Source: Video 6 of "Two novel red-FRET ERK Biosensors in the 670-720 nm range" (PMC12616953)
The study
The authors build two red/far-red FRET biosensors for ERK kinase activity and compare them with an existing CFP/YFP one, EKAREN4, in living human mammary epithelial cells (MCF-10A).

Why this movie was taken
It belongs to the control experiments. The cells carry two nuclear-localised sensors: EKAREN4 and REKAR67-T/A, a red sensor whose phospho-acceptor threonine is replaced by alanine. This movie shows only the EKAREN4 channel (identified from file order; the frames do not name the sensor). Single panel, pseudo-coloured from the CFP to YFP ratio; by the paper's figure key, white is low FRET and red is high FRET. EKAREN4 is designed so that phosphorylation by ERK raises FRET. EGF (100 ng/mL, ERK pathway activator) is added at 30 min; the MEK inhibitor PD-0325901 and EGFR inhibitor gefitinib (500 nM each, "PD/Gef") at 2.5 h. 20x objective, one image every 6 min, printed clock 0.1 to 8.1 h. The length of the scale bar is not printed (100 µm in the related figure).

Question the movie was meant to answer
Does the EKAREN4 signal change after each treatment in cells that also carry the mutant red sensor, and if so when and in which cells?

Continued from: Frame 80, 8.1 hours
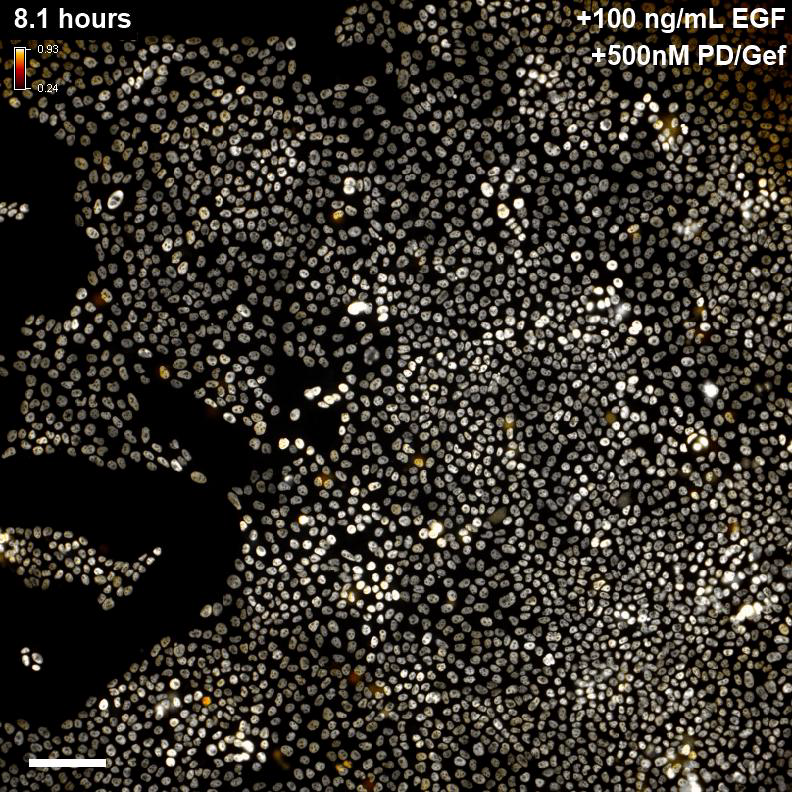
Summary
In MCF-10A cells, EGF drives EGFR, Ras, Raf, MEK and then ERK. Nuclear ERK phosphorylates EKAREN4 and raises FRET, and phosphatases reverse this. Before EGF, most nuclei sat at low FRET, with scattered active cells and one small outward ERK wave. Nearly all switched on between 0.6 and 0.8 h, fast enough for a relay of existing proteins. Activity declined at once after the peak, fastest at 1.1 to 1.3 h, without inhibitor, probably through receptor internalisation, feedback and phosphatases. It settled near 1.5 h at an intermediate average, under which single cells pulsed out of step. At 3.1 h, when the PD/Gef label was shown, all nuclei fell together about halfway to baseline, and over 90% were there by 3.3 h, so plateau and pulses needed continuing pathway input. Interphase nuclei then stayed low to 8.1 h without collective rebound. Cells divided before EGF and throughout the block, with raised FRET in mitotic discs and briefly in some daughters. Gap margins barely moved.

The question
Yes: EKAREN4 responds to both treatments. The median CFP/YFP ratio falls from at least 0.92 to 0.68 by 0.8 h, within about two intervals of EGF, in nearly all cells; a few clustered cells and rounded bodies stay low. It returns to 0.85 by 2.2 h, then to baseline at 3.1 to 3.3 h in nearly all interphase nuclei, slightly later in the gap strip. The 0.6 to 0.8, 2.2 and 2.9 to 3.3 h frames show this, and 8.1 h shows it lasts. The fall matches the on-screen label, not 2.5 h from movie start. The display bottoms out near baseline, so small residual activity could be hidden. About 60% of EKAREN4 nuclei visibly carry REKAR67-T/A, and they respond like the rest. In the companion movie of the same field, the mutant sensor shows no FRET rise with EGF, only a slight shift the other way, as the control requires.

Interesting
First, mitotic discs and some daughter pairs show raised FRET despite PD/Gef (3.6 to 8.1 h). The discs end in resolved daughter pairs, so the link to division is firm. The mutant red sensor does not rise in the same cells, which favours phosphorylation. CDK1 could act in the disc, where FRET drops as the halves part, but the second rise in some daughters is unexplained. Test with a non-phosphorylatable EKAREN4, a chromatin marker and timed CDK1 inhibition.

Second, the plateau under constant EGF hides asynchronous pulses: about 17% of tracked nuclei re-rise between 1.4 and 2.9 h, some from baseline to near peak, and this stops under PD/Gef. I am confident of the pulses; feedback as their source is a guess. Test with longer EGF exposure, and by blocking RAF feedback or DUSP synthesis.

Third, some nuclei, including the lone gap cell, read high before EGF but near baseline under PD/Gef, and around one bright cluster this activity moved outward. Dying MCF-10A cells can launch such EGFR-dependent waves [PMC11308913], but the source here is unproven. I am moderately sure the activity is MEK- or EGFR-dependent. Test with a death marker, each inhibitor alone and ligand-shedding blockers.

